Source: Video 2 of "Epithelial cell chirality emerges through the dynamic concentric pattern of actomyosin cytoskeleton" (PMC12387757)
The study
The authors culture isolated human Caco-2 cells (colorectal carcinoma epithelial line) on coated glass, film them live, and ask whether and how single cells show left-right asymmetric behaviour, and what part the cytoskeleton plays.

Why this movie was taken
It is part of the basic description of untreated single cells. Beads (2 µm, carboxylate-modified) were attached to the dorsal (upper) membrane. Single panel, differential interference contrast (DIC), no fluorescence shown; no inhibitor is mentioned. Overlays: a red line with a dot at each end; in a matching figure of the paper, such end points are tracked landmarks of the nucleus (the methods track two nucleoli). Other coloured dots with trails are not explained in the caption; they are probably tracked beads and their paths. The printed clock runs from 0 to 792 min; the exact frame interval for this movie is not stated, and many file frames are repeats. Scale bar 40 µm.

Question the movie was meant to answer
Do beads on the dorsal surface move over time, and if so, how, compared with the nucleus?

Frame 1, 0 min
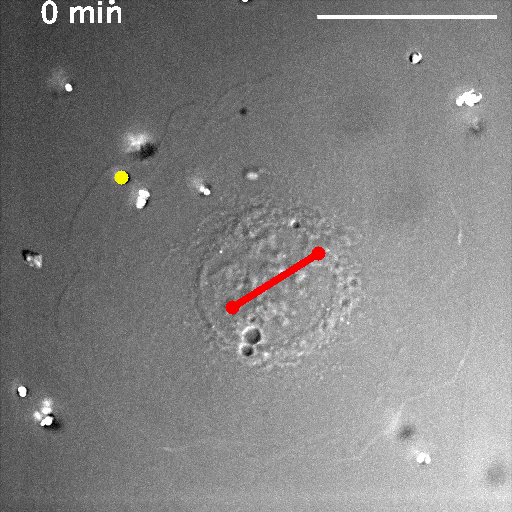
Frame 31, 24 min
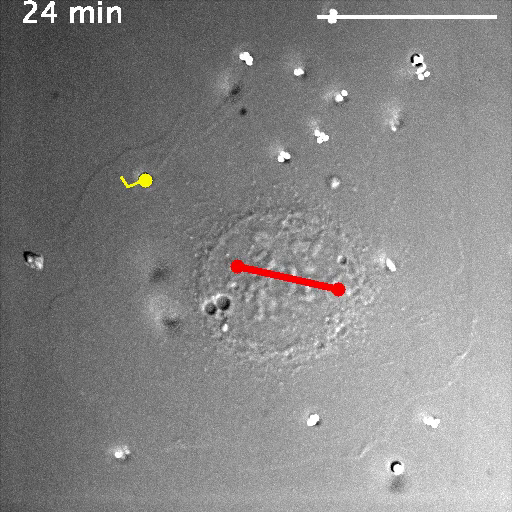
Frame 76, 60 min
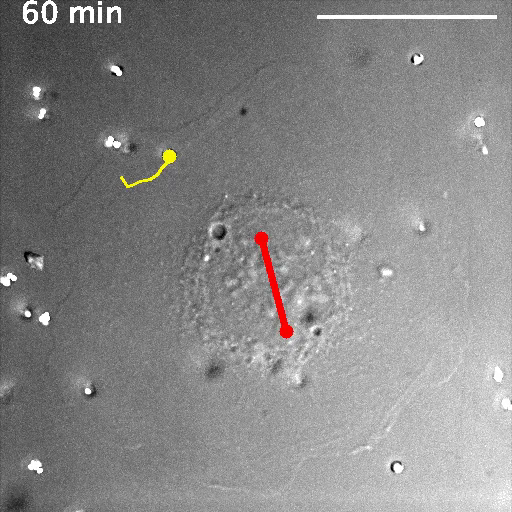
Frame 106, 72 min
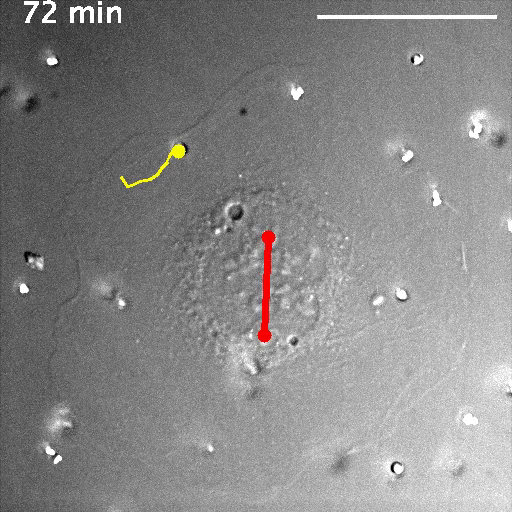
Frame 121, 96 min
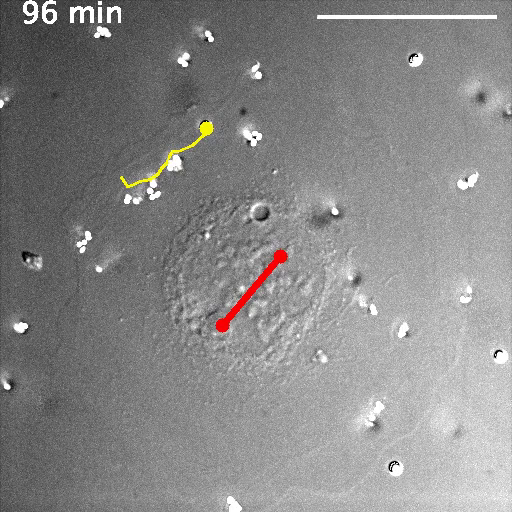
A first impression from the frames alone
Newly captured beads first move inward with a slight anticlockwise bias, then hook into the clockwise swirl. Several tracks begin with a V-shaped hook. The first leg is mainly inward but has an anticlockwise component of roughly 1-3 µm relative to the nuclear centre; the track then turns clockwise. I read this in the trails of the first bead (0-24 min), the retracing bead (408-456 min) and the lower-right bead (336-360 min). The top bead also looks anticlockwise if its start is taken as the resting bead seen there for hours. The notes call this only 'inward then clockwise'. If real, the sign of the tangential flow may change with distance from the edge, with one bias in a narrow marginal zone and the opposite farther in. That would be a radial structure of chirality inside one cell. Alternatives are a margin whose inward normal does not point at the nucleus, or tracking error of a few pixels.

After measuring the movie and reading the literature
Captured beads start inward, then turn clockwise
In one gut-cancer cell, four of five beads picked up at the edge first moved inward with a small slip against the cell's clockwise swirl, but only two of the five slipped clearly when measured against the local edge, so a reversed flow at the edge is not shown.

A reversed flow at the edge is not shown. Its two available tests came out against it or undecided: bead steps measured against the local edge average no clear bias (5 beads), and labelled actin shows no reversal at the margin (0 of 3 movies). The deciding tests, many captures, a segmented margin and finer time steps, could not be run.

A spread Caco-2 cell turns its nucleus and dorsal surface clockwise. Beads on the glass are overtaken by the edge and carried over the cell. The reader saw hooks: inward and slightly anticlockwise, then clockwise.

Hooks are seen in 4 of 5 usable beads in this one cell. About the nucleus their opening legs sum to -1.6 (magenta), -2.3 (blue), -5.0 (cyan) and -3.6 µm (navy); later steps average +2.55 µm and only 6.8% are negative. Blue's leg depends on my joining the track to a resting bead. The first bead, one of the reader's examples, is simply radial (-0.13 µm). Two further edge beads start clockwise and were set aside, one for uncertain identity.

Against the hand-read margin normal, first steps are +0.25, +0.11, -3.38, -2.72 and -0.31 µm. Only cyan and navy stay anticlockwise when that normal is turned by 20 degrees.

In the control light-sheet movie, tangential actin flow is about zero in the outer 4 µm and clockwise from 4 to 11 µm. The SMIFH2 movie and the decoded PIV movie have the same shape. This null is weak at the very edge: my actin speeds there are well below the beads' inward speeds, the SMIFH2 edge reads outward, and the authors say their PIV may underestimate flow.

The best reading, about 60%, is that beads first move inward where clockwise drive is weak and circle once deeper in, with small slips from edge geometry and capture. That cause is inferred, not tested.

The paper reports centripetal movement plus rotation of beads and plots tangential speed falling to about zero at the edge; 3 of 8 cells are negative in the last bin, without comment that I found. Inward bead transport from a lamellipodial edge is known (PMC5299216). What remains new is the order of movement per bead and the small slip, in five beads of one cell. Fibre tilt has the right sign to explain a slip, but those fibres are ventral and almost immobile. The author response images were not opened.

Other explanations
1. True anticlockwise marginal flow (about 20%). For: first nucleus-centred step at or below zero in 5 of 5 usable beads versus 6.8% of later steps, though two are within tracking error (-0.13, -0.43); 2 of 5 survive the margin test; 3 of 8 PIV cells in the paper have a negative last bin (1 of 4 DMSO, 2 of 4 SMIFH2). Against: 2 of 5 first steps are positive to the margin normal; 2 of 7 edge beads start clockwise; actin 0 of 3.
2. Guidance along tilted peripheral fibres, a mechanism for rival 1, untested. Fig 1E's tilt gives the right sign (inference). Against: those fibres are ventral and almost immobile, the beads dorsal.
3. Passive displacement by ruffles or medium (about 15%). For: a glass bead shifted about 25 px outward between two exposures and others vanished as the edge came. Against: predicts random sign.
4. Tracking error or drift (about 5% as a full account). Glass beads are stable to 0.1-0.5 µm. It can explain yellow's and magenta's first steps, not cyan or navy.

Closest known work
Nearest opened: PMC12387757 (source). Same: centripetal movement plus clockwise rotation of beads and dorsal actin in this cell type; tangential speed near zero at the edge. Left as new: only the order of events per bead (inward first, then clockwise) and the small anticlockwise slip in 4 of 5 beads.
PMC5299216 (opened, passages only): beads at the lamellipodial edge of Swiss 3T3 cells are carried rearward by polymerisation-driven flow. Same: inward first transport. Differs: seconds scale, one-dimensional drift, no handedness in the passages read.
Search abstracts only, not opened: PMC2535565 (fast lamellipodium and slow lamellum flow), PMC6432717 (chiral swirling in confined fibroblasts, epithelial cells mostly arrested at a circular stage), PMC7296148 (lateral filopodia drift). Searches for opposite-handed edge flow found no direct match.

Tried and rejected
Drift from the dark speck and left debris: centroid too noisy, replaced by resting beads. First bead-detection and block-matching scripts returned nothing and were rewritten. Orange (starts clockwise, landed away from a resting bead) and green (uncertain identity) were set aside; both start clockwise, so leaving them out favours the hook. Resting beads near (500,359) and (416,472) vanish without a followable capture. A fixed cell centre instead of the nucleus changes the sign of only one opening step, magenta's first, -0.43 to +0.12. Strongly inward later steps still go clockwise (+3.0 µm, n=34).

